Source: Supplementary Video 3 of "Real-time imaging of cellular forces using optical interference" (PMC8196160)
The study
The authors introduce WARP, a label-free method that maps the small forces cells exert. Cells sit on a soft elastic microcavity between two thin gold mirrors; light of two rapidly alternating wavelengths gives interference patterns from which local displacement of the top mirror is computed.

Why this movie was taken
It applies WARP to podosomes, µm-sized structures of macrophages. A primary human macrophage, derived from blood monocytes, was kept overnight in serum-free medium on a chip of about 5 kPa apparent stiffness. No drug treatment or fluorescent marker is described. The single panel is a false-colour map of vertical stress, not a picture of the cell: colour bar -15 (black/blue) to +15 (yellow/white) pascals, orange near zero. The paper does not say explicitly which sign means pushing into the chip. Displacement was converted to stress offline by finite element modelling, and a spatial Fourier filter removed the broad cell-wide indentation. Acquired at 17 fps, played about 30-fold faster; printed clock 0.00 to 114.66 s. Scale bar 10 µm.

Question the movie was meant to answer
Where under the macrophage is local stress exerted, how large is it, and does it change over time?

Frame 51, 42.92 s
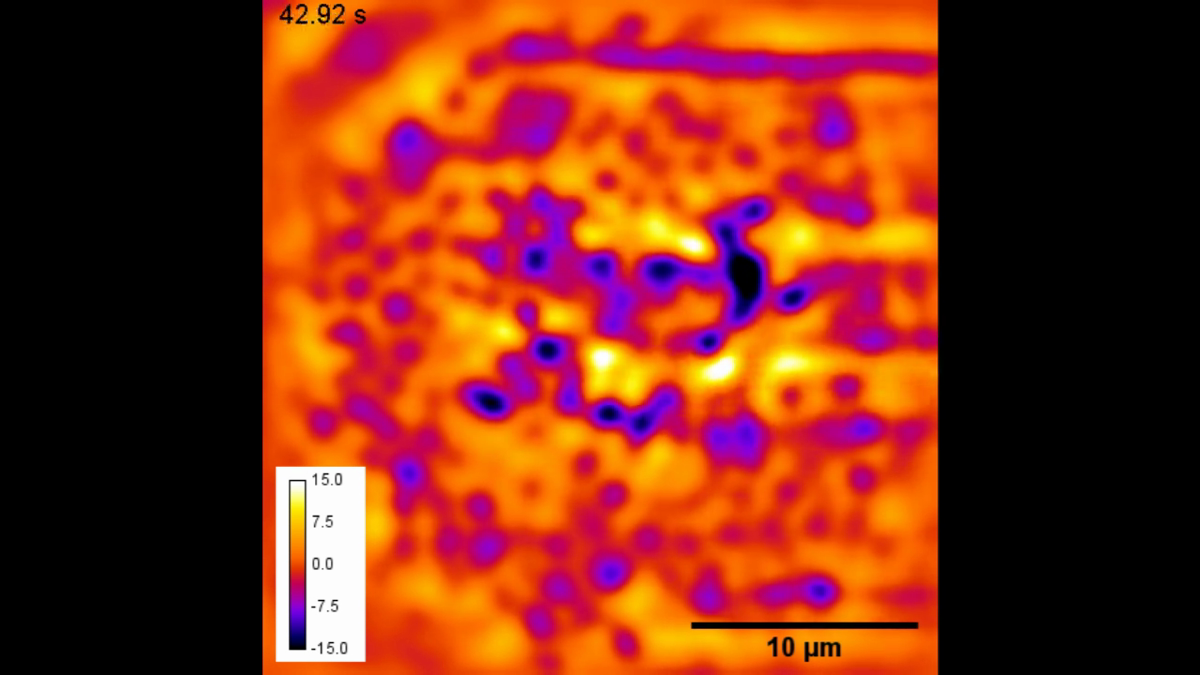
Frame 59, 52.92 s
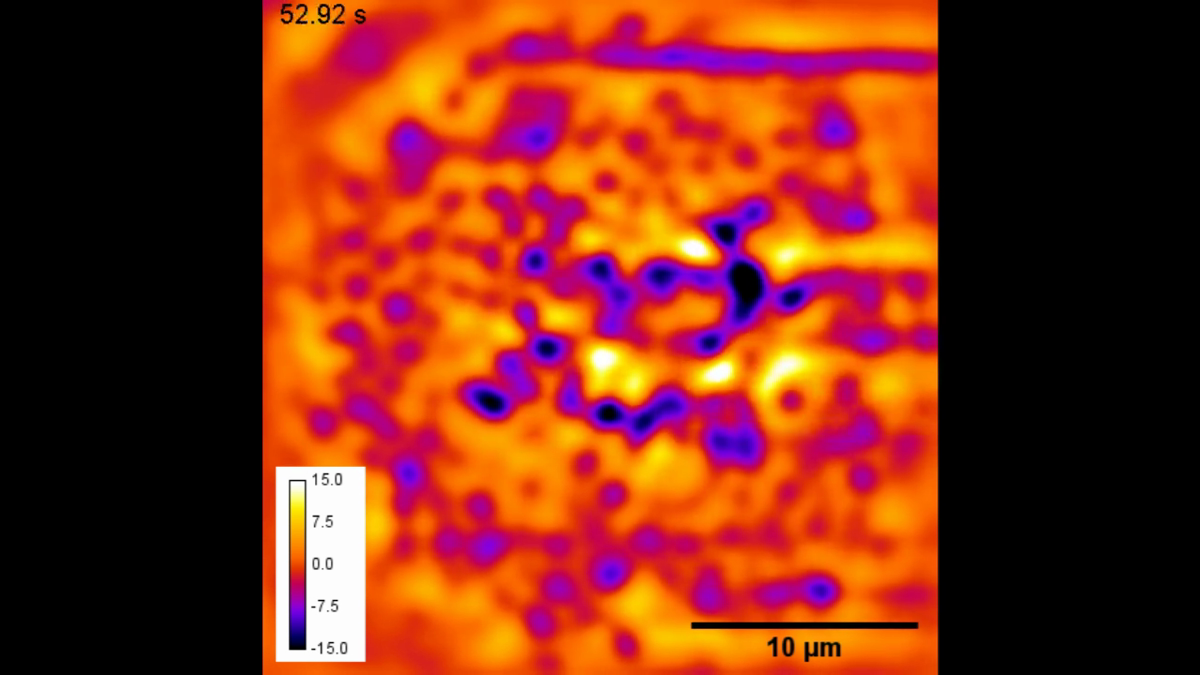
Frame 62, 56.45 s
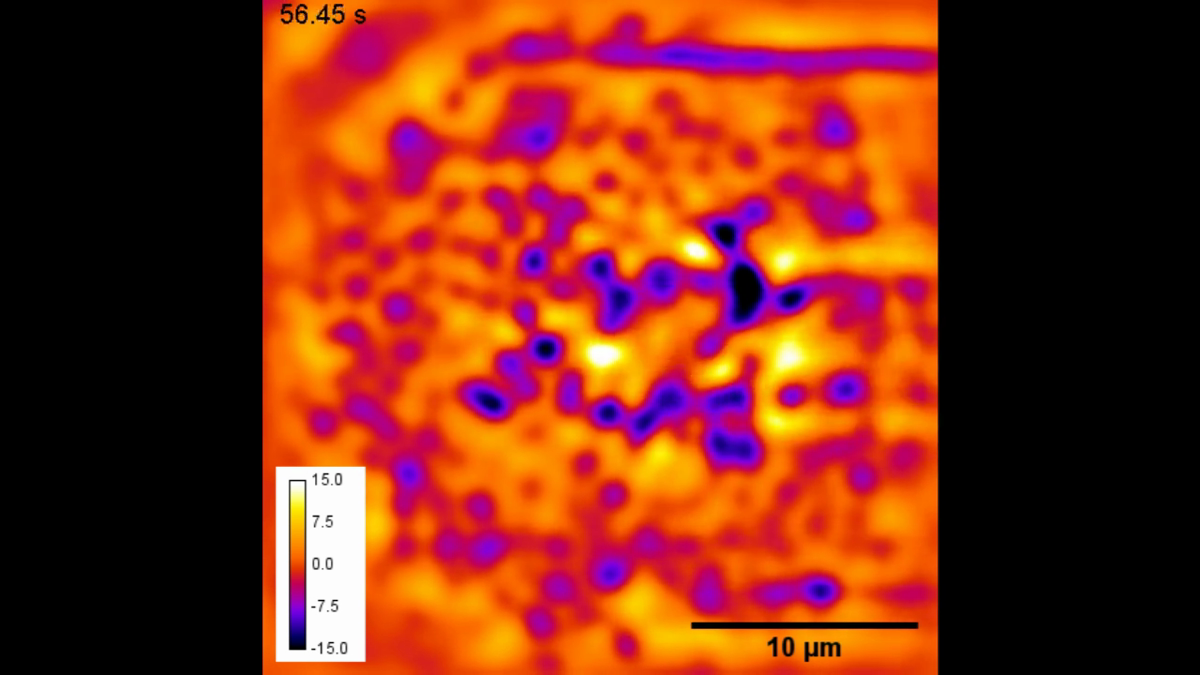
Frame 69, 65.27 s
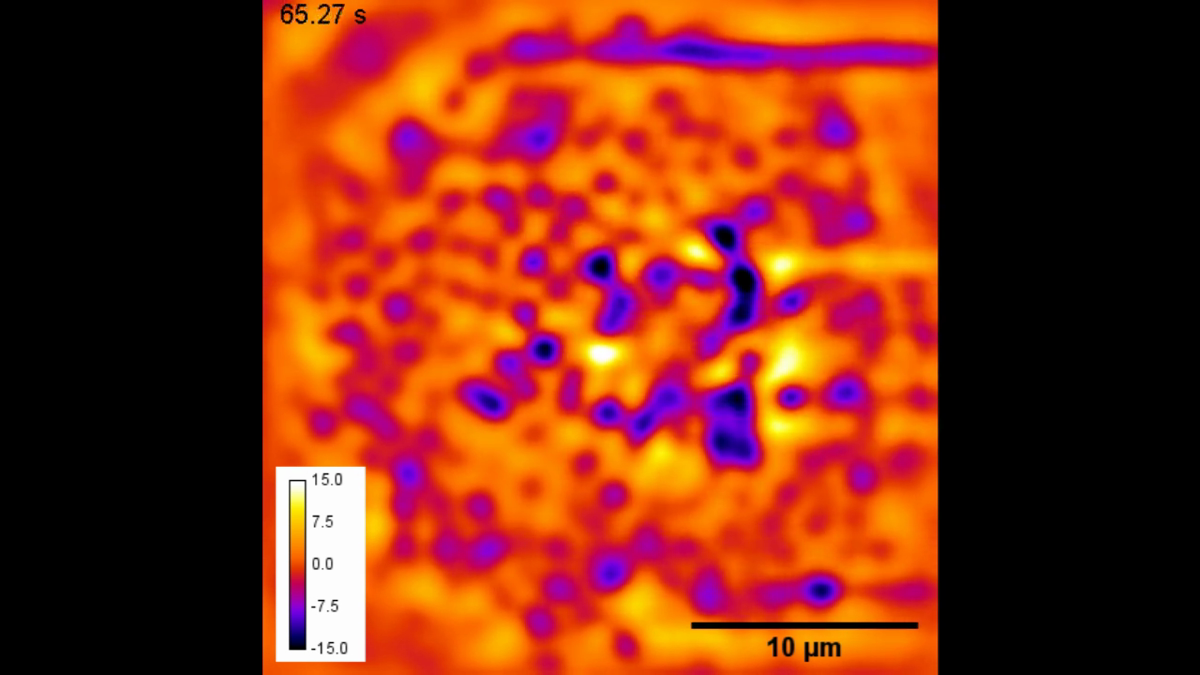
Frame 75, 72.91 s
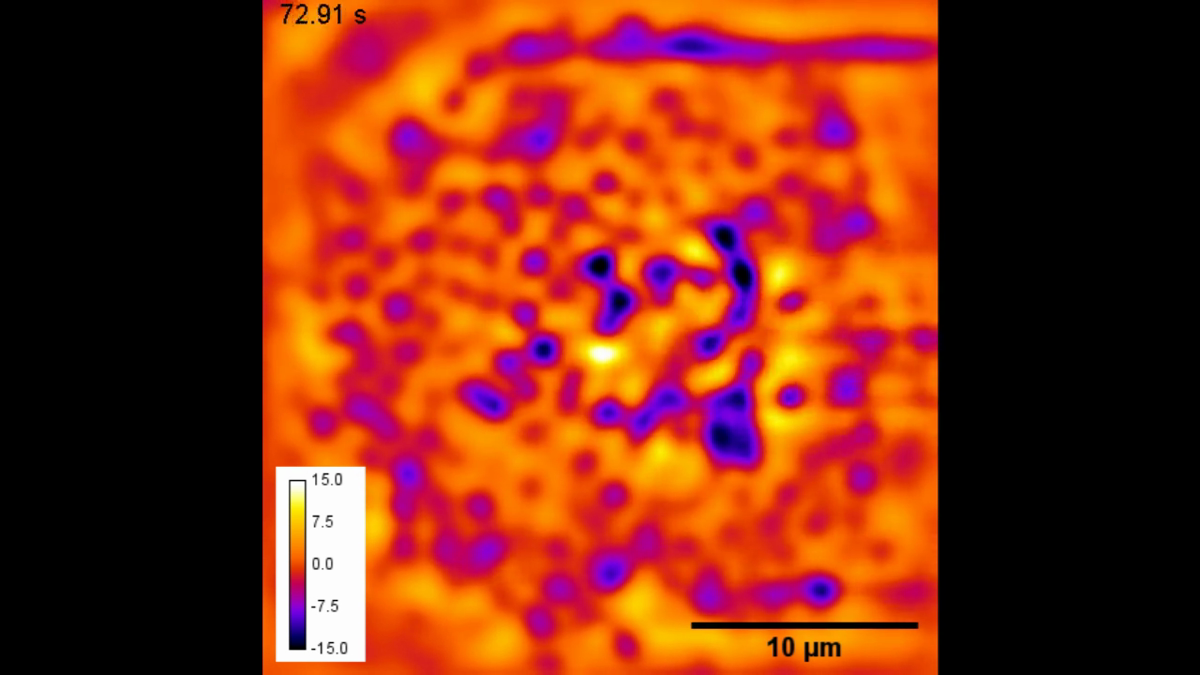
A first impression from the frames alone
One site appears to reload: a candidate second force cycle about 45-50 s after the first. Seen: this focus is near the bottom of the scale at about 45-53 s, weakens to roughly -8 or -9 Pa by about 77-88 s, deepens again to roughly -12 Pa at about 91-101 s, then fades. The adjoining bar also darkens again around 95 s. The summary says sites mostly rise and fall once and that note 10 kept this focus near -11 Pa, so the second rise was missed. The focus stays deep when the neighbouring positive band vanishes between 94.7 and 97 s, which argues against that band as the cause. It reloads while the chain, the centre and the opposite flank are losing force. Inference: an individual podosome may re-tension within a minute, faster than the roughly three peaks in ten minutes cited in the notes. Values are read from the colour scale.

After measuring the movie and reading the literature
Second force dip is mostly a background shift
One spot under a macrophage does darken a second time in the force map, but most of that change is shared by the area around it, in a half of the map where this method's streak errors also occur, so it is not good evidence that a single podosome reloaded its force.

The question is whether one podosome-like spot under a macrophage pushes, relaxes and pushes again within a minute. This is one focus in one cell; no other movie of the paper can repeat it, and the unfiltered data that would decide are not available.

I converted the colours back to pascals. The trace exists: stress reaches about -14.5 Pa at 44-52 s, weakens to -9.3 Pa by 74 s, deepens to about -11 Pa at 89-99 s and drops to -8.2 Pa by 104 s. The second dip averages 1.37 Pa against scatter of 0.1-0.2 Pa, and the spot does not move.

Whether this is a force cycle of that podosome is a separate matter. A podosome that pushes harder should deepen relative to its surroundings. The second rise instead is broad: still -0.76 Pa two micrometres away, against -1.3 Pa at the centre. After subtracting a ring median it is +0.16 to -0.35 Pa over six rings, whereas an artificial 1.37 Pa spot of similar size, put through the same subtraction, keeps 0.5-1.3 Pa. Two of five examined neighbours deepen more than the spot itself. It is not one site reloading alone.

The map has a known weakness. Fringes are counted along each line of pixels and missed transitions make streaks, which in Supplementary Video 2 run from cells to the right edge. Here the main bands begin near x=570, and double-peaked traces lie at 22 of 43 sites to the right and 0 of 37 to the left.

Several results go the other way. The loss that ends the dip is sharply spot-shaped, 2.64 Pa at the centre and nothing beyond 30 px, and a small second peak of 0.43 Pa survives ring subtraction. The left-right asymmetry also survives it, at 19 of 43 against 1 of 37. Band activity does not predict the spot's steps, and the right half is simply more active. So the podosome's final release looks real, while its second loading is mostly a change of neighbourhood. Whether that is filter spread, fringe error or true regional loading is untested.

I put a baseline shift at about 60%, a real reload, mainly regional, at 35% and a direct streak at 5%. If real it would be ordinary: the paper reports oscillations over tens of seconds and Fig. 3g plots a two-maximum podosome from this recording. Its site map, Supplementary Fig. 13e, could not be opened. The roughly three peaks in ten minutes come from F-actin imaging every 20 s, so they would not exclude a faster force signal.

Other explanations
1. Real reload, of a neighbourhood about 4-5 µm wide more than of one podosome (about 35%, of which a single-podosome cycle about 12%). For: 1.37 Pa against SD 0.1-0.2; fixed position; residual ring-subtracted peak of 0.43 Pa at 90 s; spot-shaped loss at 100-104 s. Summed negative stress within 16 px goes from about 8.6 to 11.4 pN, but this includes the surround. Against: the second rise is not spot-shaped, and the ring-subtracted rise falls short of the injected control.
2. Direct copy of one streak (about 5%). For: the y~275 right-hand band falls from 4.2 to 1.1 Pa at 100-104 s, as the dip ends. Against: both step tests negative and the map of the loss is spot-shaped.
3. Drift, repeated frames, colour reading or noise: excluded. Repeats are only the title and last 5 frames; two quiet left-side spots, (363,409) and (323,423), change by less than 0.1 Pa between the two windows. A third spot without a second dip, (608,183), drifts by -0.8 Pa, which shows baseline shifts exist on that side of the map.

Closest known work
Nearest: PMC8196160 (source, opened): same cell and recording, states oscillations over tens of seconds and plots a two-maximum podosome trace; differs only in which site, so nothing new of kind is left. PMC5802837 (opened): human macrophage podosomes, about 3 F-actin peaks in 10 min, sampled every 20 s; same repeated cycles, but fluorescence and slower. PMC10202956 (opened): model and dendritic-cell imaging, period of several minutes, coordinated waves. PMC9189428 (opened): monocyte tractions; notes that single-podosome studies filter out the cell-scale indentation. PMC7768945 (opened, only its reference list returned). Not read: van den Dries 2013 (PMC3562466, not in the collection), Labernadie 2014 and Kronenberg 2017; the source text says Labernadie saw fluctuations on similar timescales.

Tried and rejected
Right-edge row correlation: p = 0.04 over the whole movie, but a left control strip gives the same p, so uninformative; after 60 s p = 0.42. Edge activity against absolute steps: r = 0.01. Whole-map common-mode steps: negligible, SD 0.016 Pa per frame. Fisher tests on left versus right are tiny (6e-8; dynamic sites 7e-5) but neighbouring sites are not independent, so I do not rely on them. At a 0.5 Pa threshold the left half does show double peaks, 5 of 37 vs 24 of 43. The ring-subtracted count stays asymmetric (19 of 43 vs 1 of 37), so baseline shifts do not explain every double peak on the right. The first reader's argument that the band vanishing at 94.7-97 s clears the bands was rejected: another lasts to about 104 s.

